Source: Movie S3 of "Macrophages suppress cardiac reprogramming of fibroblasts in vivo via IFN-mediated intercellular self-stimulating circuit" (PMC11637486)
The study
The authors take cardiac fibroblasts from infarcted hearts of adult mice (6 days after infarction), force them to express the cardiac transcription factors Mef2c, Gata4 and Tbx5 (MGT) from a doxycycline-inducible lentivirus to turn them into cardiomyocyte-like cells, and test how interferon signalling affects this conversion.

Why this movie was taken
It is part of the functional tests of the cultured cells after 4 weeks of induction. The cells carry MGT plus a short hairpin RNA against an interferon receptor gene, Ifnar1 or Ifnar2. Movies S3 and S4 go with the same figure panel; S3 is probably Ifnar1 and S4 Ifnar2, but the file does not say. Cells were loaded with the calcium dye Fluo-4 AM (green, brighter when calcium rises) and filmed live with a fluorescence microscope. Single panel, one field. Scale bar 50 µm. No clock is printed and the frame interval is not given.

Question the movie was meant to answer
Does the calcium signal in these cells change over time and, if so, in which cells and with what pattern?

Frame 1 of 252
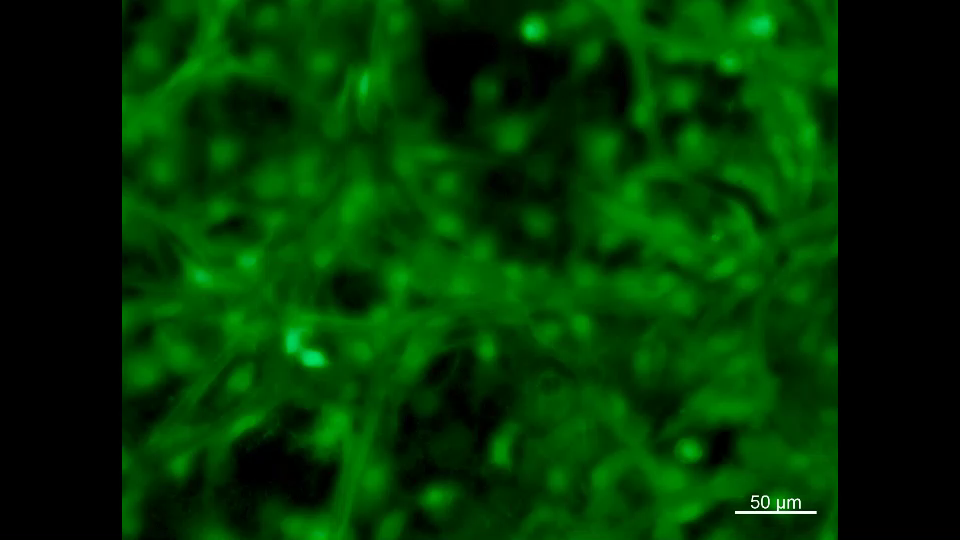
These are fibroblasts from infarcted mouse heart after four weeks of forced Mef2c, Gata4 and Tbx5 expression, with a hairpin lowering one subunit of the type I interferon receptor. That receptor, an Ifnar1-Ifnar2 pair, normally signals through JAK-STAT to switch on antiviral and inflammatory genes, so losing either subunit should dampen the response.

In mature cardiomyocytes, depolarisation opens L-type calcium channels, the entering calcium triggers ryanodine receptors to empty the sarcoplasmic reticulum, and SERCA and the sodium-calcium exchanger then clear it. Repeated, fast-rising transients would be consistent with reprogrammed cells having built part of this machinery, but not proof: unconverted cardiac stromal cells can also oscillate spontaneously through store-operated entry and IP3-receptor release (human cells, PMC9652790).

The culture is now a crowded, overlapping sheet, with broad, flat cells and long strap-like ones crossing between darker gaps. Most cells hold a modest Fluo-4 signal, consistent with resting calcium, and their rounded brighter centres are probably nuclei, where the cell is thickest and dye may collect. A few compact cells, including an adjacent pair, are much brighter. They could be caught mid-transient, but rounded or stressed cells with sustained high calcium or more dye would look the same. One frame cannot separate these. Change over time can show which cells signal; identifying converted cells would still need cardiac markers.

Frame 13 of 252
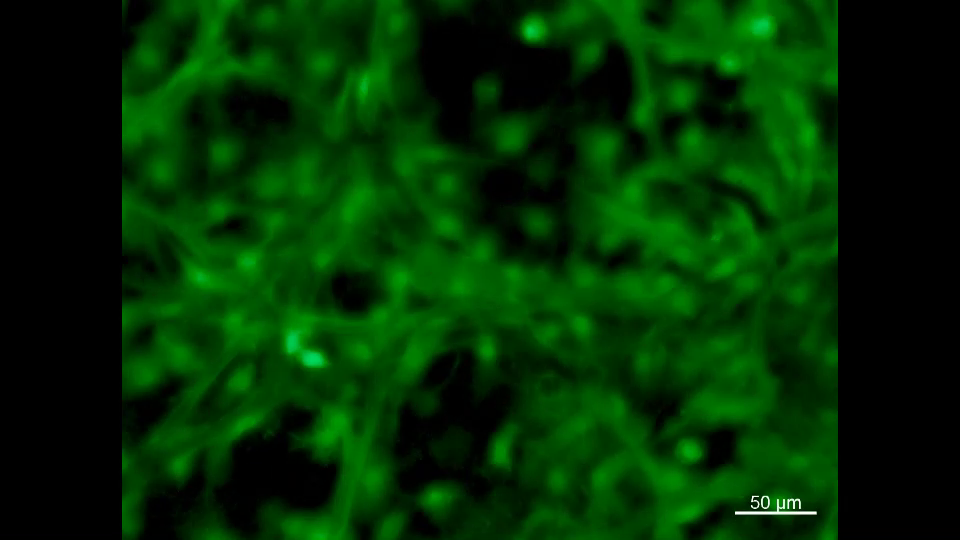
Most of the sheet stays near one calcium level for the first twelve frames, and then one cell departs from it. At frame 13 a spindle-shaped cell, lying between the lower central gap and the rounded cell beside the lower right gap, gains Fluo-4 signal although nearly everything around it darkens. A rise confined to one cell, against the general trend, is probably a calcium release or entry in that cell; its recovery is not yet seen.

The darkening is one abrupt, nearly even step between frames 12 and 13 that takes thin areas and gaps closest to black. Calcium extrusion should not remove the same amount from so many cells at once, so a black-level shift fits better.

Each camera image is held for six frames, so frames 1–12 contain only two moments in time. Their sameness is weak evidence for silence, and any beat shorter than the image spacing could be missed. The bright pair and the isolated rounded cells stay bright, which weakens a brief beat-like peak as the reason for their brightness and favours extra dye, thickness or sustained high calcium.

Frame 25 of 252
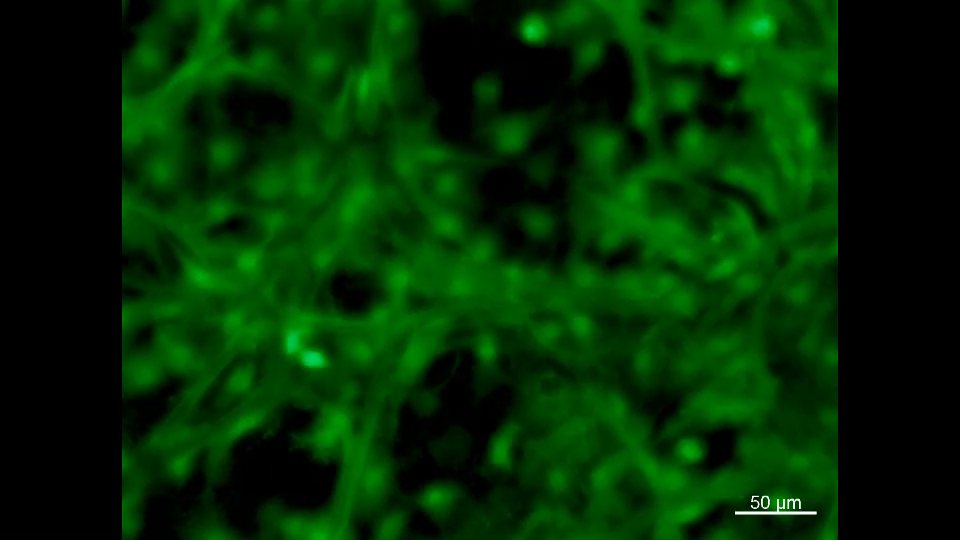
Several separate cells now produce brief calcium transients while most of the sheet stays near rest. The spindle cell near the lower central gap stays raised through frame 18 and is back to its earlier level at frame 19. In that same image two other cells brighten: a cell body in the fan of elongated cells above the curved cleft, by about a quarter of its displayed signal, and a cell on the upper rim of the lower central gap. Both have largely fallen by frame 25, when a narrow strap beside the lower right rounded cell rises.

Each rise fills a cell-shaped area and lasts a single camera image, so release and clearance fit within about two image intervals. This could be ryanodine-receptor release with SERCA and exchanger recovery, or IP3-driven spiking; one point per event cannot tell them apart. The active cells are not neighbours firing in order, so nothing resembles a travelling wave.

A long strap at the right margin, raised from the start, drops at frame 19. The narrow cell near the upper edge fades slowly, much as the bright pair does, so its decline looks more like dye loss or slow calcium decline than the end of a transient.

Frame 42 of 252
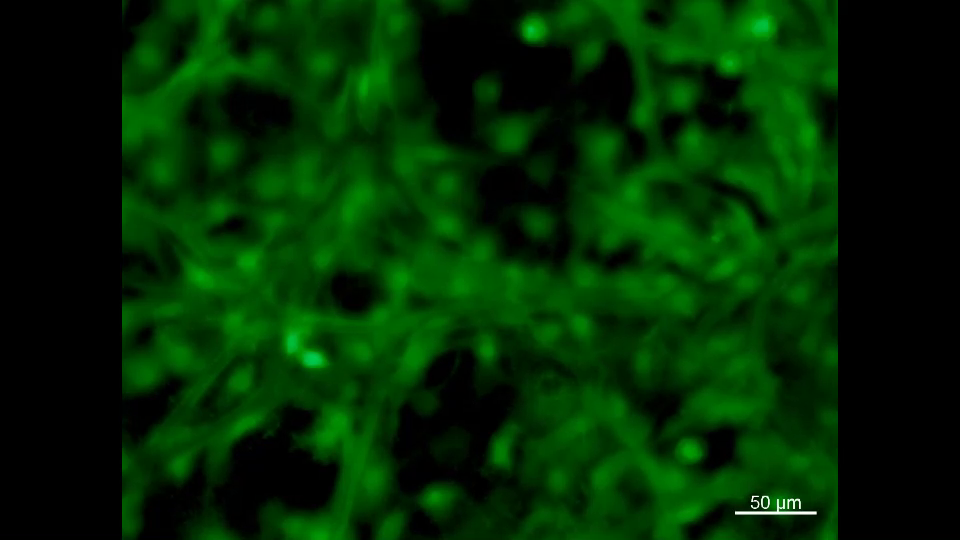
More cells fire, and some now repeat. The narrow strap beside the lower right rounded cell recovers at frame 31. In that image a broad, dim cell just below the narrow cell near the upper edge brightens by about a quarter and falls back at frame 37. The long strap at the right margin also rises from a low level for that one image, and a faint cell beside the lower central gap and a thin cell touching the spindle cell rise weakly with it. At frame 37 the spindle cell rises again, 24 frames after its first event.

A cell that rises, recovers and rises again must refill its calcium source between events, so its uptake and release are cycling. That is what a partly built cardiac calcium cycle would do, but IP3-driven oscillation in a fibroblast would also repeat. Several cells sharing frames 31–36 may mean coupling or chance, since one image is too coarse to show who led.

The firing cells do not visibly shorten. The narrow cell and bright pair keep fading slowly, on top of a slight decline shared by the sheet that fits bleaching or black-level drift.

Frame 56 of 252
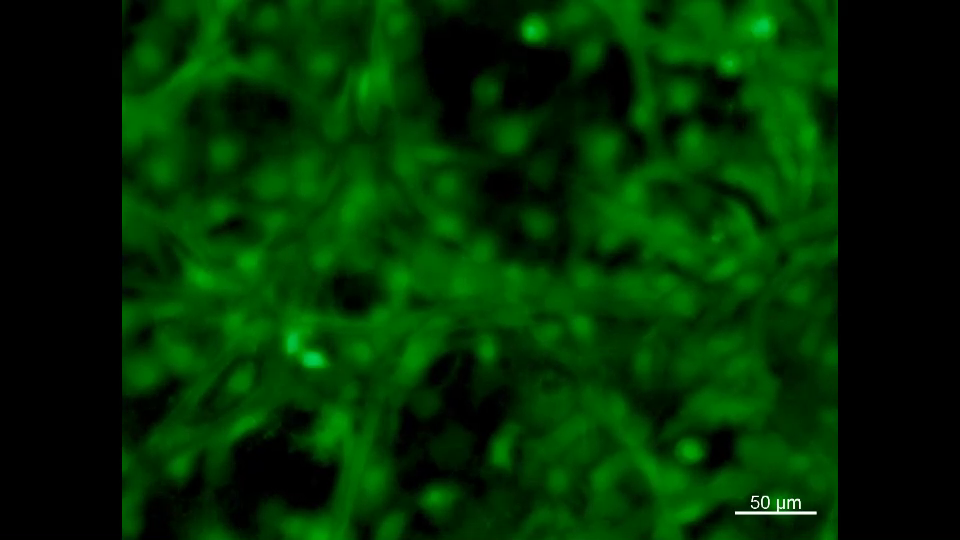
The active cells keep cycling calcium at their own times. The cell above the curved cleft rises for a second time in frames 43–48, 24 frames after its first event, and is back down at frame 49. The long strap at the right margin then rises in frames 49–54, 18 frames after its last event, together with the faint cell beside the lower central gap. At frame 55 the narrow strap beside the lower right rounded cell rises again, 30 frames after its first. Repeats in the same cells, at different spacings, point to independent oscillators rather than one pacemaker driving the sheet.

A separate change is shared by the whole field: at frame 49 gaps and cells all lighten together and stay so, with the dimmest areas gaining most. It has no starting cell and no recovery, so it fits a shift in black level or exposure better than a calcium rise, and the individual transients stand out after it is allowed for.

The bright pair and the rounded cells join none of these events. Their brightness therefore still looks like dye load, thickness or sustained calcium.

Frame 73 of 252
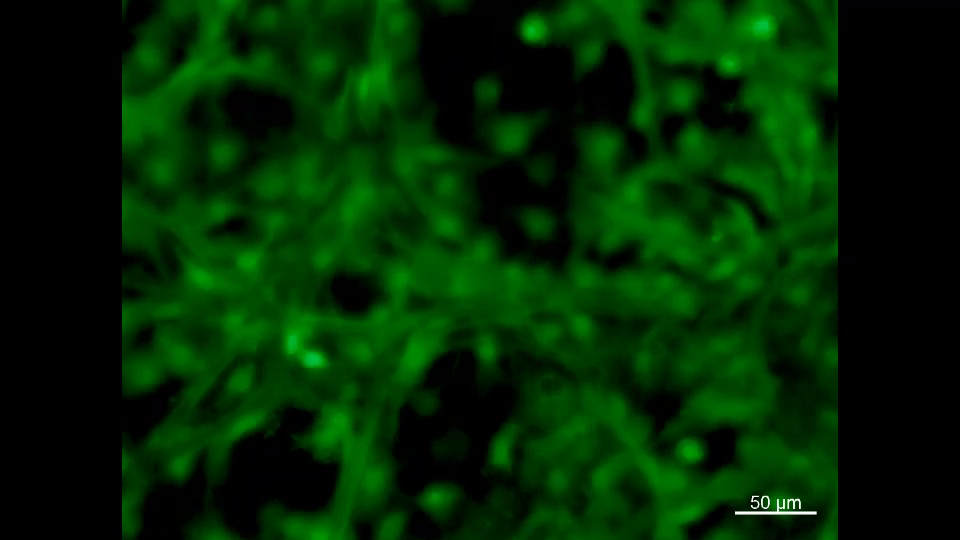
A burst of calcium transients now involves at least five separate cells in one camera image. The narrow strap beside the lower right rounded cell recovers at frame 61; then, in frames 67–72, the spindle cell, the cell on the upper rim of the lower central gap, the faint cell beside that gap and the strap at the right margin all rise. The cell above the curved cleft begins to rise with them and is brighter still at frame 73, so its release builds across two images. Shared timing could reflect gap-junction coupling or a common stimulus, but the cells are scattered, most surrounding cells stay flat, and coincidence among several oscillators is also possible.

The strap at the right margin has now risen at frames 31, 49 and 67, a steady spacing of three images. That is the most rhythmic behaviour so far, although its true rate could be faster, because beats between images would go unseen.

The whole field darkens at frame 61, recovers at 67 and darkens again at 73, most in the dimmest areas. This is shared by active and silent cells, so black-level shift remains the better reading. The bright pair and the upper rounded cell are slowly dimming.

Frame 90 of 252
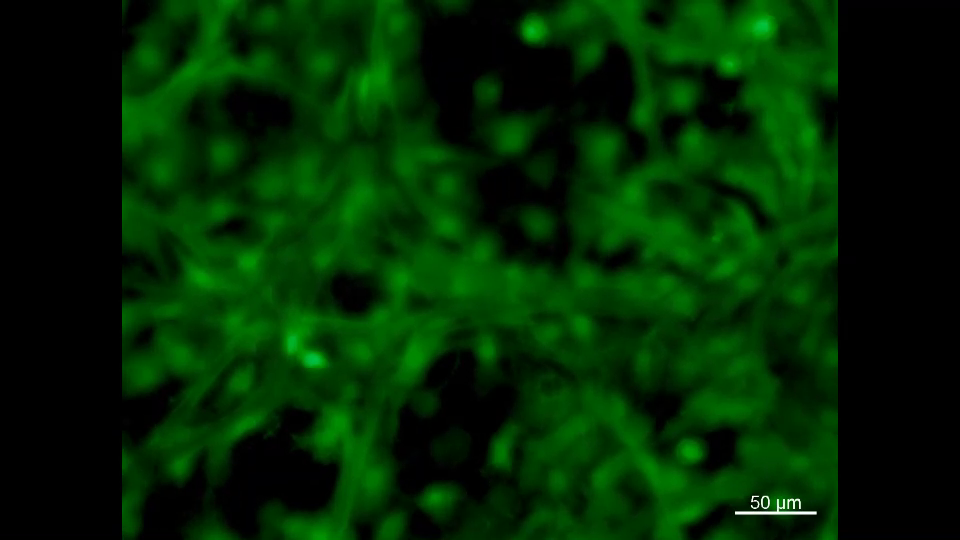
The active cells relax and then a few fire again. The cell above the curved cleft and the one on the upper rim of the lower central gap, raised at the end of the last stretch, return toward rest by frame 79, and frames 79–84 are quiet everywhere. In frames 85–90 the long strap at the right margin rises once more, its fourth event at the same 18-frame spacing, and the faint cell beside the lower central gap rises with it for the fourth time. The narrow strap beside the lower right rounded cell also fires, 30 frames after its last event but more weakly.

The repeated pairing of the marginal strap with a faint cell roughly 180 µm away is suggestive of a link through intervening cells, but both are rhythmic, so two oscillators drifting into step would look alike.

The weaker third event in the narrow strap could mean less calcium released, a partly depleted store, or bleached dye. No firing cell visibly shortens. The bright pair and the rounded cells continue their slow dimming without a transient.

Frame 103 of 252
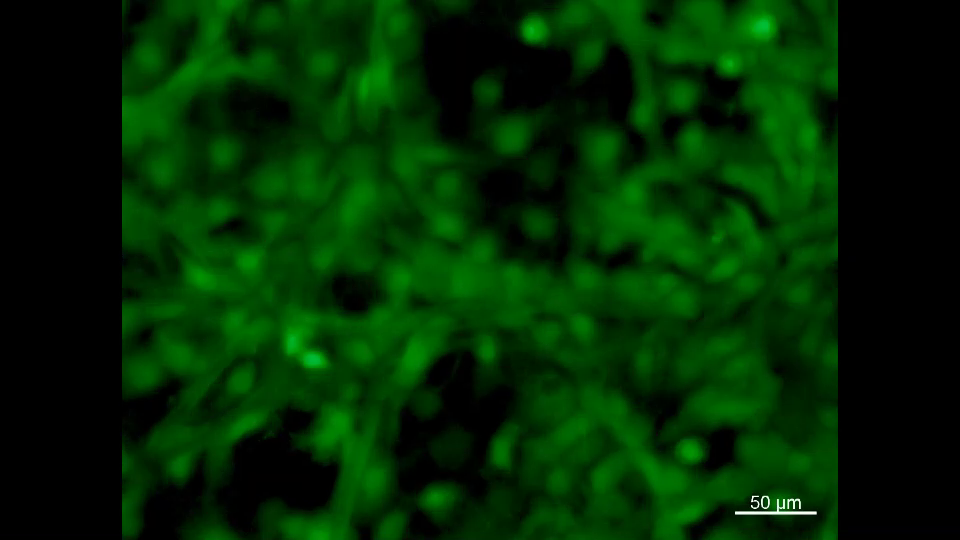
Calcium activity thins out in this stretch, though it does not stop. The spindle cell near the lower central gap rises in frames 97–102, 30 frames after its previous event, and falls again at frame 103. The strap at the right margin stays low through frames 91–102, then begins to brighten at its outer end at frame 103, which would keep its 18-frame spacing.

The whole field darkens abruptly at frame 91 and lightens at 103. Dim margins and faint cells near the gaps fade and return with it, while the thicker bodies change less in proportion. A shared jump with no starting cell fits a black-level shift, and it makes weak rises hard to judge here: the start of the marginal strap's event coincides with the field's return and is therefore uncertain.

The spindle cell's rise is safer, because it occurs between two images with the same black level. About two fifths of the recording has passed, and a handful of cells have shown repeated transients while most have shown none.

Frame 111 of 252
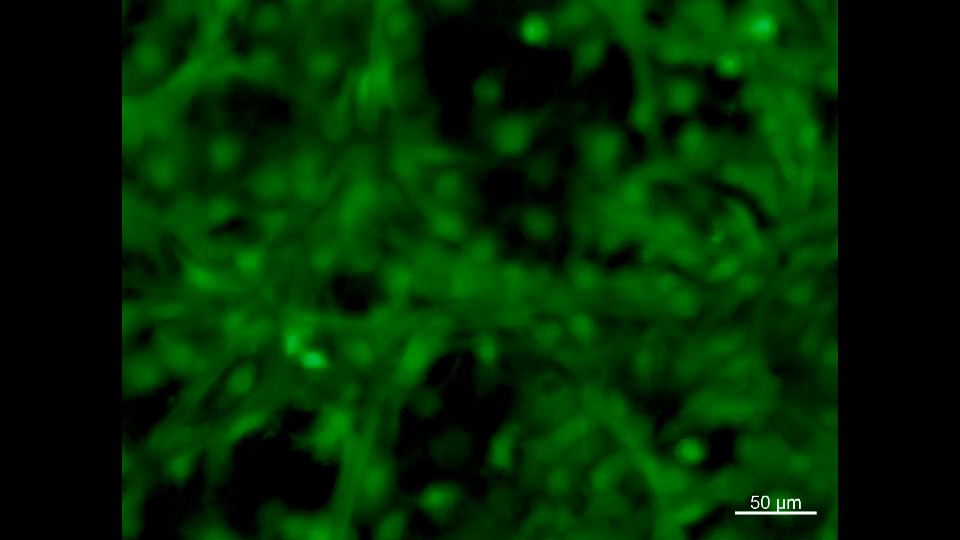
The long strap at the right margin is the active cell here. Its outer end is already raised, and at frame 109 the rise extends along the inner length of the strap and is still present at frame 111. A calcium signal that appears first at one end and then along the rest of the cell would suggest release spreading within the cell, but two images are too few to prove a direction, and the first of them coincides with a change in black level.

The faint cell beside the lower central gap, which rose with this strap four times earlier, does not visibly join it now. That loosens the case for tight coupling between them.

Other cells show no clear rise. The remaining change is a very slight darkening shared by cells and gaps, consistent with bleaching or black-level drift. The bright pair and the rounded cells hold almost level over these few frames.

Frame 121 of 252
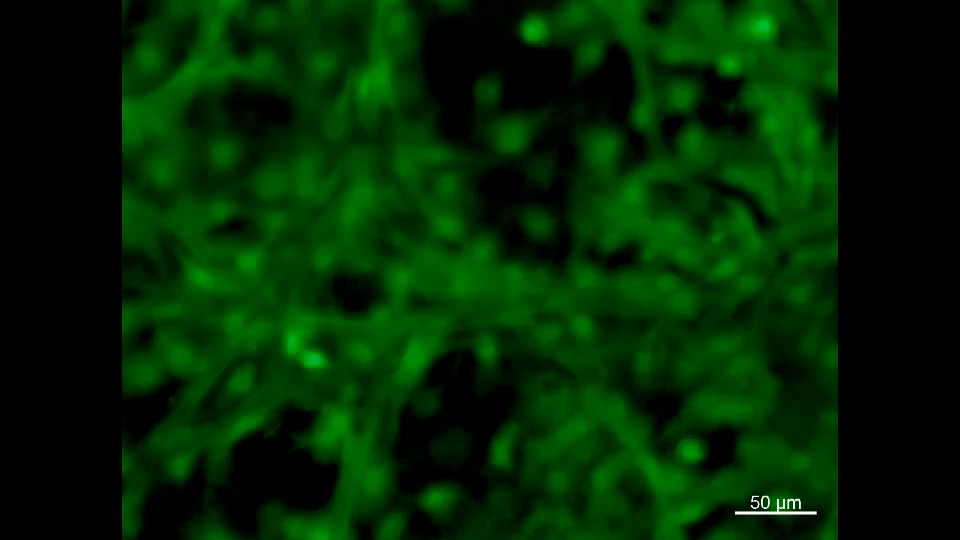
The sheet's scattered oscillators continue at a slower pace. The strap at the right margin returns to rest at frame 115, the faint cell beside the lower central gap rises weakly in frames 115–120, and at frame 121 the cell above the curved cleft brightens sharply, its first large event since frame 73. The strap and the faint cell now peak in different images, so any link between them is not fixed.

Longer gaps between events in the same cells could mean slower store refilling, weaker excitation or cumulative light exposure; none can be chosen from Fluo-4 alone.

No cell visibly shortens or tugs on its neighbours, even when its calcium rises. A strongly contracting cell in a sheet this crowded would probably pull on attached cells, so these transients are either uncoupled from contraction or drive too little force to see. The thin cells toward the right edge darken slightly together with the spaces around them, which fits the shared drift rather than calcium removal.

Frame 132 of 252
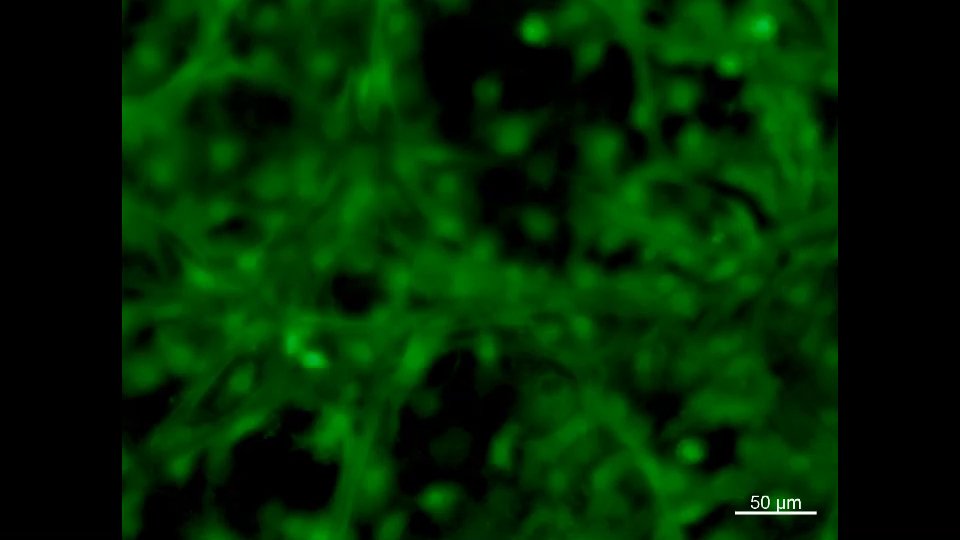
One calcium transient ends and another begins in different cells. The cell above the curved cleft falls back at frame 127, one camera image after it rose, so its release and clearance again fit within about two image intervals. In the same image the long strap at the right margin brightens, most toward its outer end, and is still raised at frame 132. The two cells exchange no visible signal through the cells between them, so they probably fire independently.

The recurrence in the cell above the cleft, with full recovery each time, shows that its uptake and extrusion keep up with release. That fits a working endoplasmic or sarcoplasmic store, but does not say whether ryanodine or IP3 receptors open it.

The cells around the curved cleft dim by a trace along with the spaces beside them, as shared drift would do. No cell visibly shortens. The recording is just past its midpoint, and without a frame interval these events cannot be turned into a firing rate.

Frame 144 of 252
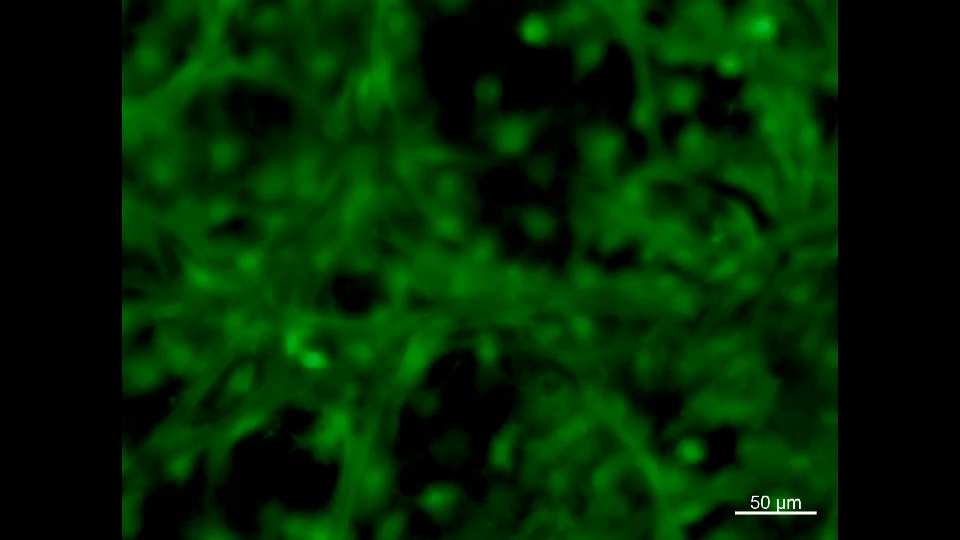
Several cells signal again, mostly more weakly than before. The strap at the right margin stays raised through frame 138 and falls at frame 139, so this event spans two camera images rather than one. The spindle cell rises faintly in frames 133–138. At frame 139 the cell above the curved cleft fires once more, 18 frames after its last event, and a thin strand running from the narrow cell to the upper edge brightens in the same image; both are still raised at frame 144.

The spindle cell's event is less than half its early size. Bleaching would shrink every signal somewhat, but its resting brightness has fallen little, so smaller release is also possible.

The bright pair and the rounded cells, including the one beside the lower right gap, remain clearly outlined without a transient. Fluo-4 AM is trapped only after esterases inside a cell cleave it, and a cell whose membrane fails usually loses the dye, so these cells are probably still intact, though stress or chronically raised calcium is not ruled out.

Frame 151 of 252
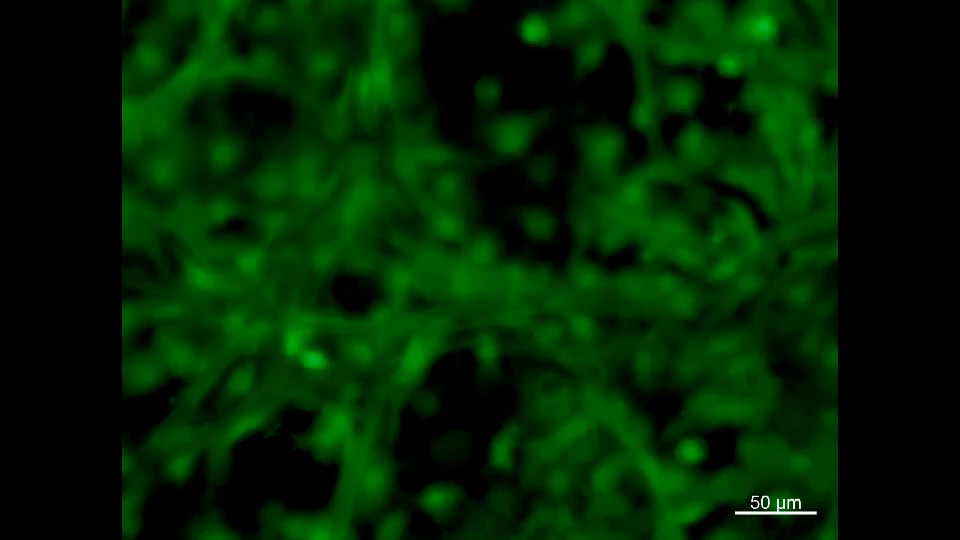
The cells that had just fired recover. The cell above the curved cleft and the thin strand reaching the upper edge both drop back at frame 145, completing single-image transients, and no other cell clearly rises by frame 151. Their simultaneous recovery need not mean coupling, since events this short all end at the next camera image.

The frames here are close together but hold only two new images, so this brief quiet says little about fast beats between them. It also cannot exclude small local release events such as calcium sparks, which whole-cell brightness at this resolution would probably miss.

The bright pair, the rounded cells and the cells around the curved cleft darken slightly together at frame 151, as the shared drift would produce. No cell visibly shortens.

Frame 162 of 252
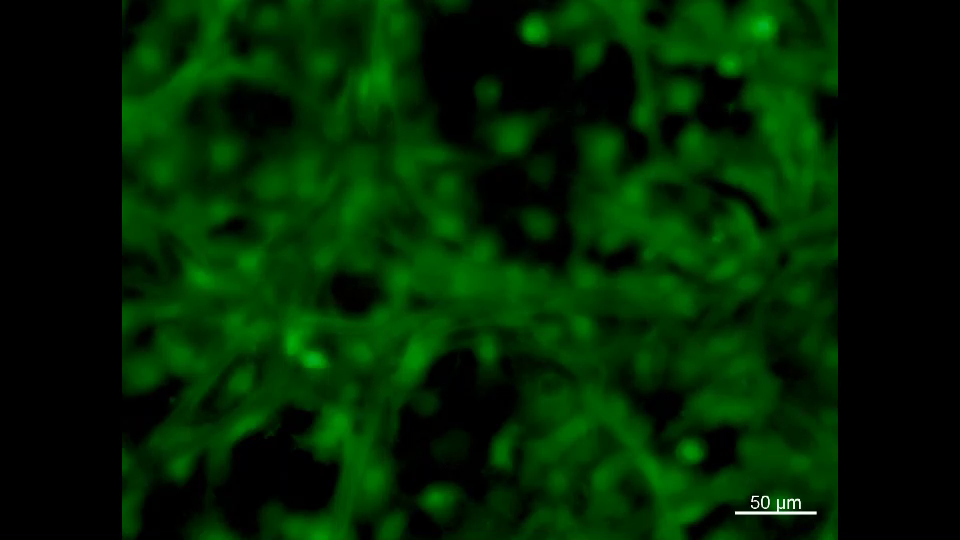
The long strap at the right margin fires again. It brightens along its length at frame 157 and is still raised at frame 162, by about a quarter of its displayed signal, while the cells beside it stay level or darken slightly. Its first four events came every three camera images; the pauses since then have been longer, so whatever paces it has slowed or become irregular. A shrinking drive from spontaneous depolarisation or a slower-filling store could do this, as could phototoxic stress.

No other cell clearly rises. The thin cells between the curved cleft and the lower right gap darken by a trace together with the spaces beside them, which continues the shared drift.

The rounded cell beside that gap keeps a bright centre inside a dimmer rim. A steady centre-to-rim pattern suggests thickness or dye gathered over the nucleus, whereas the strap shows what a real transient looks like in this field: a rise that fills the cell and stands out from its neighbours.

